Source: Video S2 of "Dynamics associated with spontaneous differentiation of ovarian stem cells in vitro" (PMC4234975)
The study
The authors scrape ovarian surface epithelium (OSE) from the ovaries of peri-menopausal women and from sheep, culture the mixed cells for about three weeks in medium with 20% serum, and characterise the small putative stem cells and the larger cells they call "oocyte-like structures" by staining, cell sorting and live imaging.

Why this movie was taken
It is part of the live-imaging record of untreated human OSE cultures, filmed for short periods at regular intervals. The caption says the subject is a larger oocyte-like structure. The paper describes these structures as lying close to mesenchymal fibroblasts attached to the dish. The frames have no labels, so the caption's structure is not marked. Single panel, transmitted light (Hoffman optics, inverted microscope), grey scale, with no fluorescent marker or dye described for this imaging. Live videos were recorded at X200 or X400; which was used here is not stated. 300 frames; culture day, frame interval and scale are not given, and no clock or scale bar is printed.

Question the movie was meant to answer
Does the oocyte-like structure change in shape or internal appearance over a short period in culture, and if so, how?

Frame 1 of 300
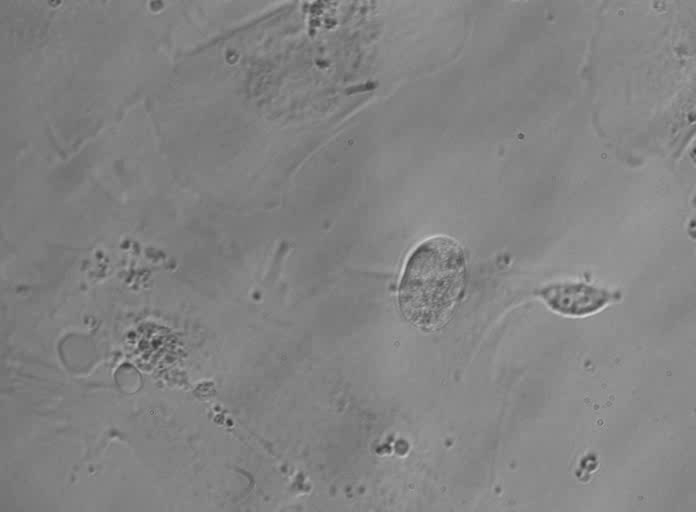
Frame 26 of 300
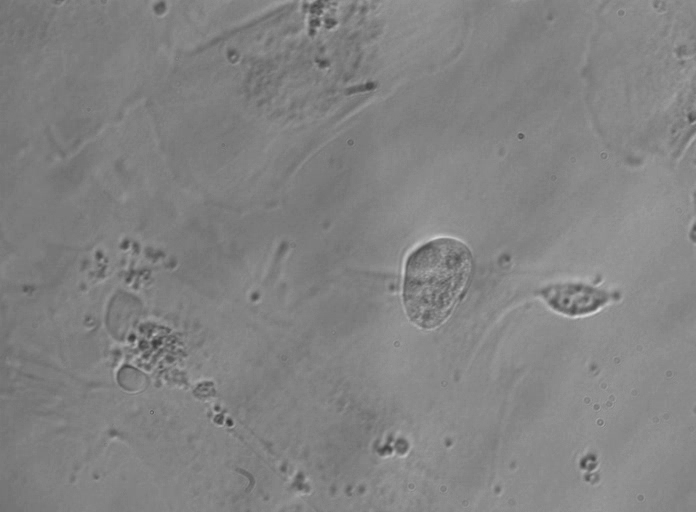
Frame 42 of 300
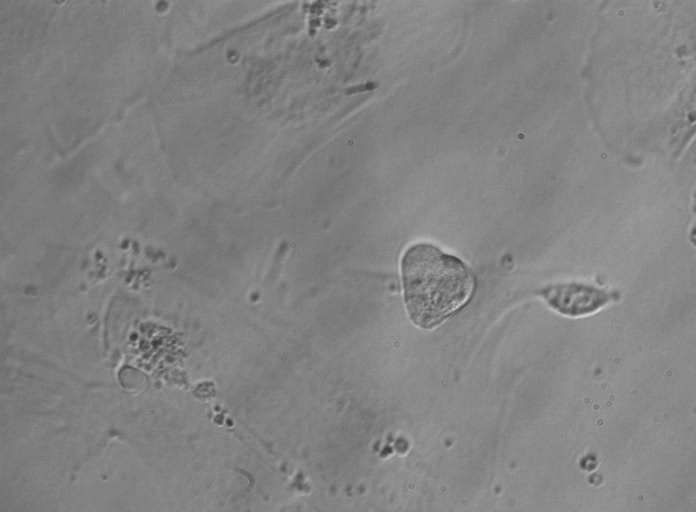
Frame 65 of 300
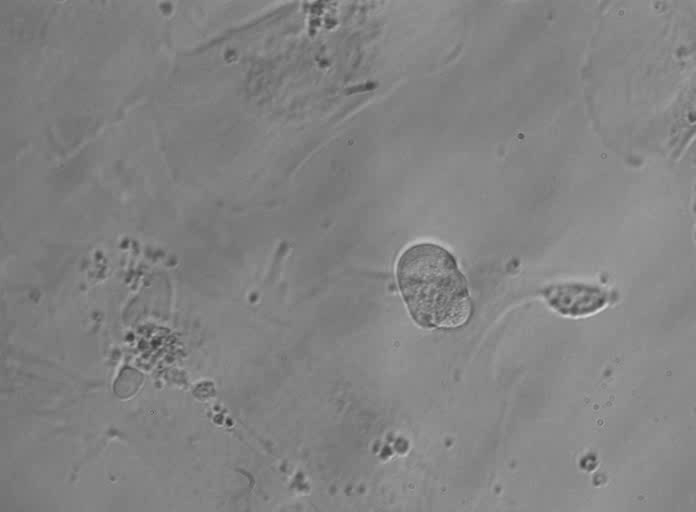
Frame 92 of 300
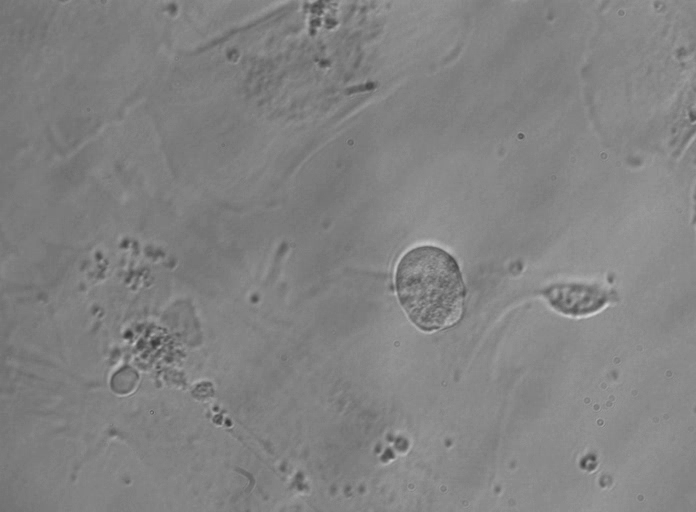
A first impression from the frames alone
The cell repeats one detailed shape sequence almost twice, like a running cortical cycle. Seen: near-matching shapes pair up at similar lags across the whole sequence: 1 with 154, 35 with about 188-196, 65 with about 223-231, 94 with about 250-257, 120 with 282, 129 with 291 and 137 with 300. The lag is about 155-163 frames by eye. Not only the outline recurs: the curved line in the upper shoulder, the lower corner lobe, the waist and the oblique top also return in order. Random blebbing would not be expected to repeat the same order of sites. Known: dissociated embryonic and other rounded cells can show circus movements and actomyosin oscillations. Inference: a self-sustaining wave of cortical weakening and re-contraction runs round this cell. Later pairs may have slightly longer lags, which would mean slowing, but the sampled frames are too sparse to establish that. Fewer than two full rounds are recorded, and no time interval is given.

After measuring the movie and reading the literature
A bulge sweeps the same way twice
One cell that the authors call oocyte-like repeats its shape changes about every 164 frames: a bulge slides clockwise from upper right to the bottom and lower left, then a new one rises at the upper right, while the interior does not turn; a full lap of the cell was not seen.

The first reader saw one large ovoid cell pass through the same shapes almost twice. That is right. What the reader inferred from it, a wave running round the cell, is only partly right.

The repeat is measurable. Similarity of the cell's image to itself falls as the shape changes, then peaks once more at a lag of 164 frames; traced outlines peak at 163, with correlation 0.71 against -0.44 near half a cycle. Named pairs match in the shoulder line, waist and corner lobe. The file is not looped, and other regions do not share the strong peak. The lag does not lengthen. But this is one repeat in one cell: no phase-randomised surrogate in 500 equals it, whereas 1-5% of smooth-noise surrogates do.

In both rounds a bulge stands at the upper right, slides clockwise down the right side, and ends at the bottom or lower left. The granular interior does not turn with it: net core rotation is 3.5 degrees, by a method that recovers imposed rotations. So the cell is not rolling, and its contents do not circulate.

The test for a full lap came out against the first reader. A synthetic lobe going all the way round gives one turn in the first shape mode and two in the second per period. The cell gives about 0.9 in each in the first round, and in the second round the first mode runs backward. Between frames 149 and 153 the greatest bulge jumps from the lower left to the upper right, and the upper left flank hardly moves. The path is a one-sided sweep that restarts, mixed with a standing exchange of shape.

Travelling bulges also occur in two cells of Video S1 and in a granular, fibroblast-like neighbour, which sends blebs from 9 to 4 o'clock once and does not repeat. These cells were picked because they move, so no frequency follows. Movement of this sort is thus seen in at least one cell that does not look oocyte-like.

The cause is untested. Local cortical weakening and actomyosin re-contraction would fit; so would a stressed cell. The paper reports streaming or rotation in either direction, and Fig 6E-G shows a lobe moving, apparently anticlockwise, but the text read gives no period or order. The nearest paper opened describes periodic contraction waves travelling around mouse blastomeres (PMC8982894). This is a new case of a known kind, useful mainly as a caution against reading such movement as streaming of the contents.

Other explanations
1. Standing exchange between two or three sites, with sliding only on the right side. For: the jump, the quiet flank, mode-1 reversal. Against: continuous slide down the right side in both rounds. Partly merged with the best explanation; as the whole account about 25%.
2. Full-lap circus wave. Failed its test; could survive only if the lobe passes out of focus under or over the left flank. About 15%.
3. Chance repeat of random blebbing. 0/500 phase-randomised surrogates, but 1-5% of smooth-noise ones. About 5%.
4. Whole-cell rolling. Against: net core rotation 3.5 deg, working positive control. About 3%.
5. Interior streaming as prime mover (the authors' view). Against: no net core circulation, texture returns to the same place; transient flow into the lobe is not excluded. About 8%.
6. Loop, drift or focus. Excluded by noise correlation and other regions.
7. Blebbing of a stressed or dying cell. Compatible with all of the above; no viability test exists in the movie.
(1 and 2 differ only in geometry and overlap with the best explanation, so the figures do not add to 100.)

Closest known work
Nearest opened: PMC8982894 (passages read): periodic cortical waves of contraction travelling around mouse blastomeres, period falling from 150 to 80 s from zygote to 8-cell stage; it says such waves are also known in cell culture and in starfish and frog oocytes. Same: periodic shape change moving along a cell's margin. Differs: many cells, timed; here one human culture cell, large lobes, partial sweep, no time base. What is left as new: only the lag, order and one-sided path in this one cell of an OSE culture.
PMC13226715 (passages read): blebbing and multidirectional nuclear rotation in mouse fetal germ cells; no circling periodic lobe in the passages read.
PMC1131924 (passages read): human OSE cultures; movement and shape change used as a sign of viability; no order or period.
PMC3542801 and PMC4529805 (Kapustina 2013, Driscoll 2015; periodic shape change in cultured cells): could not be opened, title only; probably nearer than any paper read.
Circus movement of dissociated embryonic cells: established knowledge from memory; no open paper retrieved.

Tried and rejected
Full-lap running wave: failed against a synthetic full lap. Slowing of the cycle: slope not different from zero. Common handedness: contradicted by Fig 6E-G and text. Texture-threshold segmentation: merged halo and background. Cell area: not used, contour includes the halo. The annulus kymograph did not follow the neighbour's pale bleb; followed by eye. Absolute period: no frame interval. Cause: no reporter or drug in any movie.

